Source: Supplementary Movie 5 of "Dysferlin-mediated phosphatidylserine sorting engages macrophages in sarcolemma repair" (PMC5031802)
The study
The authors use a laser to make small lesions in the sarcolemma (plasma membrane) of single muscle fibres in living, anaesthetised zebrafish embryos, 3 to 5 days old, and film how fluorescent reporters of lipids and repair proteins behave.

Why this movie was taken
It compares a lipid reporter with a repair protein in the same wounded myofibre. Left panel, green: LactC2:GFP, a calcium-independent sensor that binds the lipid phosphatidylserine (PS); the paper says that before wounding it labels the sarcolemma and Z-lines. Right panel, red: AnxA2a-mO, annexin A2a fused to mOrange, a protein of the membrane repair machinery. Both panels show the same field. The methods give a two-photon laser at 860 nm for wounding and confocal imaging with a 63x water objective at room temperature. The printed clock runs from 0 to 282 s; it is not stated whether the 0 s frame is before or just after the wound. Coloured arrows were added by the authors. Scale bar 4 µm.

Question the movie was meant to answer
Do the PS sensor and AnxA2a change in distribution after a membrane wound and, if so, where and when does each change?

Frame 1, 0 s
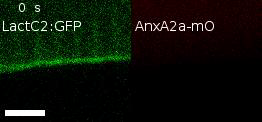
The muscle fibre still has an unbroken sarcolemma with phosphatidylserine (PS) spread along it, and no repair response is visible. In most resting cells, flippases keep PS in the inner, cytosolic leaflet. LactC2:GFP is made inside the fibre, so it probably reads this inner pool: it forms a continuous line along the fibre edge, with no gap or local peak. Weaker sensor signal fills the sarcoplasm, with faint cross-bands about 2 µm apart, which fits the Z-line labelling reported in the paper, perhaps on T-tubule membrane nearby. The space outside the fibre is nearly empty of both reporters.

AnxA2a-mO is dim and diffuse in the sarcoplasm and not enriched at the sarcolemma. That is expected at resting calcium, because annexins generally need raised calcium to bind acidic lipids such as PS firmly.

A laser lesion would let calcium flood in, giving annexin a reason to move to the membrane. LactC2 binds PS without calcium, so a local rise in its signal would suggest more PS or PS-rich membrane there, though folded or stacked membrane could look similar. The even edge suggests that the fibre is unwounded or was hit too recently to have responded; this frame cannot separate the two.

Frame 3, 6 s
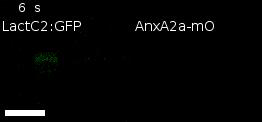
The sarcolemma is probably being wounded at this moment. LactC2:GFP is visible only in a faint patch about 2.5 µm long on the fibre edge, while the rest of the sarcolemma and the sarcoplasm go dark for both reporters at once. A real loss of PS, or leakage of both proteins from the whole fibre, is unlikely to look so uniform, so the darkness is most simply the scan being confined to the 860 nm target. The patch is then probably GFP excited by the wounding laser, and it is not evidence of PS enrichment.

If so, the 0 s frame is most likely the pre-wound baseline, which settles the earlier uncertainty. A hole here would let calcium enter down its steep gradient and should start annexin binding at the wound edges within seconds. No such recruitment can be judged yet: AnxA2a-mO shows nothing at the target, but its resting sarcoplasmic signal is missing too.

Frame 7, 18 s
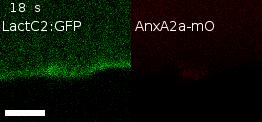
The wounded sarcolemma is now gathering AnxA2a and, more weakly, PS, the first repair response visible in this movie. The scan is still confined to the target at 12 s, so lesioning probably continued until then. By 18 s AnxA2a-mO forms a faint patch about 2.5 µm long on the fibre edge, where the rest of the sarcolemma shows no enrichment. Calcium entering through the lesion probably lets nearby cytosolic annexin bind acidic lipids at the wound, within about 12 s of the first targeting. Calcium itself is not imaged.

LactC2:GFP still runs along the whole edge, but has a blurred peak at one end of the annexin patch, about 1.6 times as bright as the neighbouring sarcolemma. Much of that contrast arises because the neighbouring sarcolemma is dimmer than at 0 s; the peak itself barely exceeds the pre-wound line. It could be early PS enrichment, or membrane folded or tilted after injury. The fibre edge, nearly straight at 0 s, now bows outward at the wound, so the local membrane has been deformed.

Both reporters are back throughout the fibre, which supports the restricted scan rather than leakage. The annexin patch lies about 1.7 µm along the fibre from the target, perhaps because the fibre shifted or contracted.

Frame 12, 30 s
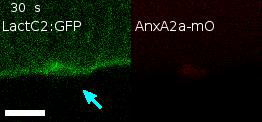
The wounded sarcolemma is holding its first AnxA2a patch and adding only a little. The total AnxA2a-mO above its surroundings rises by roughly 20% from 18 to 30 s and its peak by about 10%, while the patch stays about 2.5 µm long and reaches over 1 µm into the fibre. The signal stays local, which fits cytosolic annexin being captured at the lesion, probably while calcium there is still raised. Much of the first recruitment therefore came before 18 s. The diffuse sarcoplasmic pool shows no clear depletion.

The LactC2:GFP peak persists and brightens slightly, so it was not just noise at 18 s. It overlaps one end of the annexin patch, where annexin is also brightest, and bulges toward the sarcoplasm, while dimmer sensor-labelled membrane continues through the rest of the patch. This supports modest, early accumulation of PS-rich membrane alongside the annexin, perhaps drawn in from nearby sarcolemma or by vesicles, but infolded membrane remains possible. PS could help retain annexin, though the overlap does not prove it.

No gap in the sarcolemma is resolved. The authors' arrow marks the wound area, but its intended meaning is not given.

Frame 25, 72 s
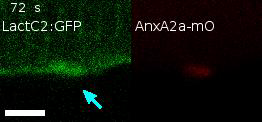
The wounded sarcolemma is now building a shared patch of AnxA2a and PS-rich membrane. LactC2:GFP is not confined to its first peak before this: a second, weaker spot about 1.8 µm nearer the arrow is visible at 36–48 s and brightens gradually, until by 60–72 s the two merge into a band 3.5–4 µm long over most of the annexin. AnxA2a changes little at 36–54 s, then rises by about a third by 72 s. Its densest part moves from beside the first PS peak to the arrow-side end, further than the PS peak itself shifts, so new annexin is added mainly at that end.

Both components were already enriched by 18–30 s and both grow here, so the movie does not show that one follows the other. PS could provide more annexin binding sites, while annexin could cluster PS-rich membrane; vesicle delivery or folding remains possible.

The sarcolemma just beyond the band is about 15% dimmer for LactC2 at 72 s, and the line on the other side of the wound dims by a similar amount. PS-bearing membrane may be flowing into the wound from both sides, but tilt, focus or bleaching could also dim it, and this is not evidence of an open hole. The patch shifts along the fibre, probably partly through drift.

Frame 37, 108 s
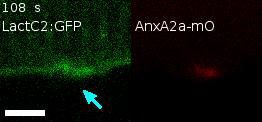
The wound patch is now being rearranged more than enlarged. Total AnxA2a-mO changes little between about 84 and 108 s, so net annexin capture has paused, perhaps because calcium is falling as the lesion seals or because local binding sites are filling. Neither is imaged. The bright core stays at the arrow-side end, with a fainter tail toward the sarcoplasm.

PS-rich membrane persists with it. The LactC2:GFP band separates into two lobes of similar brightness, one on the sarcoplasmic side and one at the fibre edge near the arrow, continuing the two-spot layout seen from 36–48 s. The edge lobe overlaps the densest AnxA2a, while the inner lobe meets its tail. This fits PS-rich membrane gathering around the annexin core, though a fold crossing the focal plane could look similar. Both patches shift about 0.8 µm in the same direction, and the sarcoplasmic cross-bands shift the same way by about 0.5 µm, so much of this is fibre drift.

The sarcolemma beyond the arrow-side end, dim at 72 s, is a continuous LactC2 line from about 84 s, so tilt or focus explains that dimness better than lasting PS depletion. The line on the other side of the wound stays dim.

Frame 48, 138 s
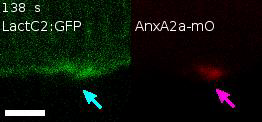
The fibre resumes loading AnxA2a into the repair patch. After the pause, total AnxA2a-mO rises by about 35–40% between 108 and 138 s, mostly from about 120 s, without much lengthening. The gain is concentrated in the core at the fibre edge, which brightens by about a third and separates better from the fainter tail running obliquely into the fibre. Capture at the core therefore still exceeds loss, probably with packing, perhaps through annexin crosslinking of membrane; the earlier pause was not saturation.

PS-rich membrane changes little in total. The LactC2:GFP lobe with the annexin core becomes the stronger, while the inner lobe with the tail weakens slightly. So annexin is being added faster than PS-sensor signal over this interval. The persistent two-part structure is either clustered membrane or a fold. Both reporters shift together by roughly half a micrometre, so fibre drift is likelier than sorting of one past the other.

LactC2 on the sarcolemma to the other side of the wound keeps fading gradually, faster than the sarcoplasm, which membrane flow, focus or bleaching could each explain.

The authors' new arrow on the AnxA2a core does not mark its onset, since annexin was visible by 18 s. LactC2 remains in the sarcoplasm, which argues against major leakage but does not prove sealing.

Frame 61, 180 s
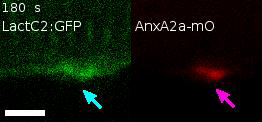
The fibre goes on enlarging its repair patch with both components. Total AnxA2a-mO rises by about half between 138 and 180 s, fastest up to about 156 s and more slowly after that. Core and tail both brighten, and the patch extends at its core-side end from about 2.1 to 2.5 µm at half-maximum. Because the diffuse sarcoplasmic signal is nearly flat over the same period, this is local capture rather than a general brightness change. Continued calcium entry, or stable crosslinking of annexin and membrane that slows its release, could sustain it; calcium is not imaged.

PS-rich membrane gains too: LactC2:GFP excess over the flanking sarcolemma rises by roughly 30%, mostly by 162 s, in both lobes. The outer lobe's brightest part now lies about 0.5 µm beyond the annexin core, so the core sits between the two PS lobes rather than directly on one. The dip between the lobes varies from frame to frame without progressive merging, which favours a lasting membrane cluster or fold over a passing focus effect.

The patch hardly drifts now. The sarcolemma just beyond the core shows no lasting further dimming, so it gives no evidence of local PS depletion. Cross-bands remain recognisable, so the nearby sarcomeres show no obvious disruption.

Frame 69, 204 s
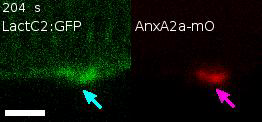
The fibre keeps adding AnxA2a to its repair patch, while PS-rich membrane strengthens at the lobe next to the annexin core. Total AnxA2a-mO rises by about a fifth between 180 and 204 s. Core and tail brighten in proportion, the core staying about 1.5 times as bright as the tail, and the half-maximum length stays near 2.5 µm, so annexin is being packed onto existing patch membrane rather than spreading along the sarcolemma.

The outer LactC2:GFP lobe becomes about 10% brighter and more compact from about 198 s, while the inner lobe gains nothing. This would fit membrane still being gathered or packed beside the dense annexin. But the fibre jumps outward by about 0.4 µm at 204 s, when the outer lobe also turns more oblique, so a fold turning more edge-on to the focal plane could concentrate the signal instead. The outer lobe's brightest part stays about 0.6 µm beyond the annexin core. Both reporters make the outward shift together, most likely through fibre movement.

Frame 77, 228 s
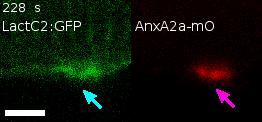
The fibre extends its repair patch and spreads AnxA2a more evenly through it. Between 204 and 228 s AnxA2a-mO lengthens from about 2.5 to 3.1 µm at half-maximum, mostly by 216 s and mainly at the end nearest the outer PS lobe. The tail brightens while the core dims slightly, so the core stands out less, yet total annexin still rises by about 15%. New annexin is therefore probably binding at the patch end and along the tail, perhaps with some redistribution from the core. The sarcolemma away from the wound is not consistently blurrier, so a focus change alone explains this less well.

PS-rich membrane shows no further net gain in this interval, but it keeps the brightness the outer LactC2:GFP lobe had reached by 204 s, so that rise was not a single-frame flicker. The lobe changes from an oblique streak to a rounder patch, which a tilting fold or cluster could explain, and the inner lobe stays weaker. Annexin is thus reaching membrane that was already rich in PS-sensor signal. Both reporters shift back inward together by about 0.4 µm, which fits fibre movement rather than one separating from the other.

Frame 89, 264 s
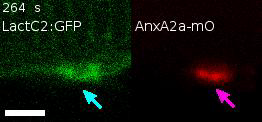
The fibre is now adding to its repair patch only slowly. AnxA2a-mO keeps a half-maximum length of about 3 µm, so the lengthening has stopped, and its total rises by about 5–7% between 228 and 264 s. Core and inner tail both brighten, making a slightly crisper, continuous streak that fits local packing.

PS-rich membrane gains modestly as well, by about 15%, mainly at the inner lobe, which approaches the outer one in brightness. Its layout also becomes more curved: from about 246 s both LactC2:GFP lobes reach toward the sarcoplasm and join through a dimmer base at the fibre edge, making a shallow U or V. The densest AnxA2a lies near that base, almost 1 µm from the brightest part of the outer lobe, continuing the offset that has been present since about 150 s. Annexin-bound membrane may be flanked by PS-rich folds or clusters, or dense annexin may limit LactC2 access to PS; a tilted fold remains possible. Lasting overlap elsewhere fits a stable joint patch, but sealing is still not measured.

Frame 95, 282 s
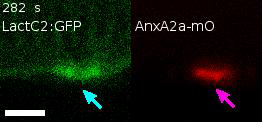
The fibre is maintaining its repair patch, with at most a few per cent more AnxA2a and no clear further PS gain. AnxA2a-mO keeps its length, but its brightness is now nearly even from the former core to the inner tail, mainly because the tail has caught up. LactC2:GFP keeps two lobes joined at the fibre edge. By 282 s the lobes are nearly equal and the U is shallower, so its curvature was probably partly tilt or focus. The densest AnxA2a runs from the inner lobe to the base, while the other PS lobe overlaps dimmer annexin, so the two are associated but not matched point for point.

Over the whole movie, AnxA2a is at the wound by 18 s and its total there grows about eightfold by 282 s, with a pause at about 84–108 s and a slow finish. The PS-sensor signal is also locally raised by 18 s, broadens gradually up to 72–84 s, and gains again after about 144 s. Neither is lost. This fits a lasting PS-rich, annexin-bound repair patch that is fed for minutes, but the movie does not show where its membrane came from, which reporter depends on the other, or when the lesion sealed.

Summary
A wounded muscle fibre must close its sarcolemma quickly, and this one builds a local patch of annexin and PS-rich membrane and keeps feeding it for minutes. At 0 s, probably before wounding, LactC2:GFP follows an even sarcolemma and AnxA2a-mO is diffuse in the sarcoplasm. The lesion is probably made at 6–12 s, when the scan seems confined to the target. By 18 s AnxA2a is at the fibre edge with a blurred LactC2 peak at one end of it. Calcium entry probably drives the annexin capture, because annexins generally need calcium to bind acidic lipids, but calcium is not imaged here; in a companion recording of another fibre with a small lesion it stays raised near the wound for about 3 minutes. Annexin changes little at 36–54 s, rises to 84 s, pauses to about 108 s, then climbs again to reach about eight times its 18 s total by 282 s, growing slowly after about 228 s. LactC2 adds a second spot by 36–48 s, forms a band by 72 s and two lobes by 108 s, and gains again after about 144 s. Both reporters persist to 282 s, which fits a stable repair patch, although sealing is not measured.

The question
Partly answered. Both reporters change at the wound. AnxA2a goes from diffuse at 0 s to a patch by 18 s that keeps accumulating to 282 s; this is clear, because sarcoplasmic AnxA2a does not rise with it. LactC2 goes from an even line to a local peak at 18–30 s, a band at 72 s and two lobes by 108–282 s. Its lobes end about three times as bright as the sarcolemma on one side of the wound, but only about 1.5 times the pre-wound line, because that sarcolemma dimmed by half. Local enrichment is likely, but folded or tilted membrane could contribute. Both are already raised in the first full image after wounding, so the order of onset is open; after that, annexin grows by the larger factor. One wound cannot show the source of the PS, or whether either reporter depends on the other. Related work on zebrafish muscle reports PS and cholesterol gathering in the repair plug within seconds, with the lipid source still unclear (PMC10831942).

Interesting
First, the densest AnxA2a lies between the two PS lobes, with the outer lobe centred about 0.5 µm beyond it from about 150 s and almost 1 µm late. Annexin-bound membrane may be flanked by PS-rich folds, or dense annexin may block LactC2 from PS. Confidence is moderate for the offset and low for its cause; fast z-stacks, correlative electron microscopy and a second PS sensor would test it.

Second, sarcoplasmic AnxA2a-mO falls by about 40% between 18 and 150 s, then stays flat while the patch almost doubles. The wound may draw down the free annexin pool early, but the late mismatch argues against simple depletion, and bleaching or focus could explain the fall. Confidence is low; unwounded fibres scanned identically, or photoconverted annexin, would test it.

Third, LactC2 on the sarcolemma on the side away from the arrow is weaker at 18 s than at 0 s, then fades from about 66 to 174 s, more than the sarcoplasm does, and levels off. The segment just beyond the arrow-side end shows no such steady fall. PS-rich membrane may flow into the wound from one side, but tilt, focus or bleaching remain possible. Confidence is low; photoactivating a membrane-anchored tag beside the wound could trace flow.

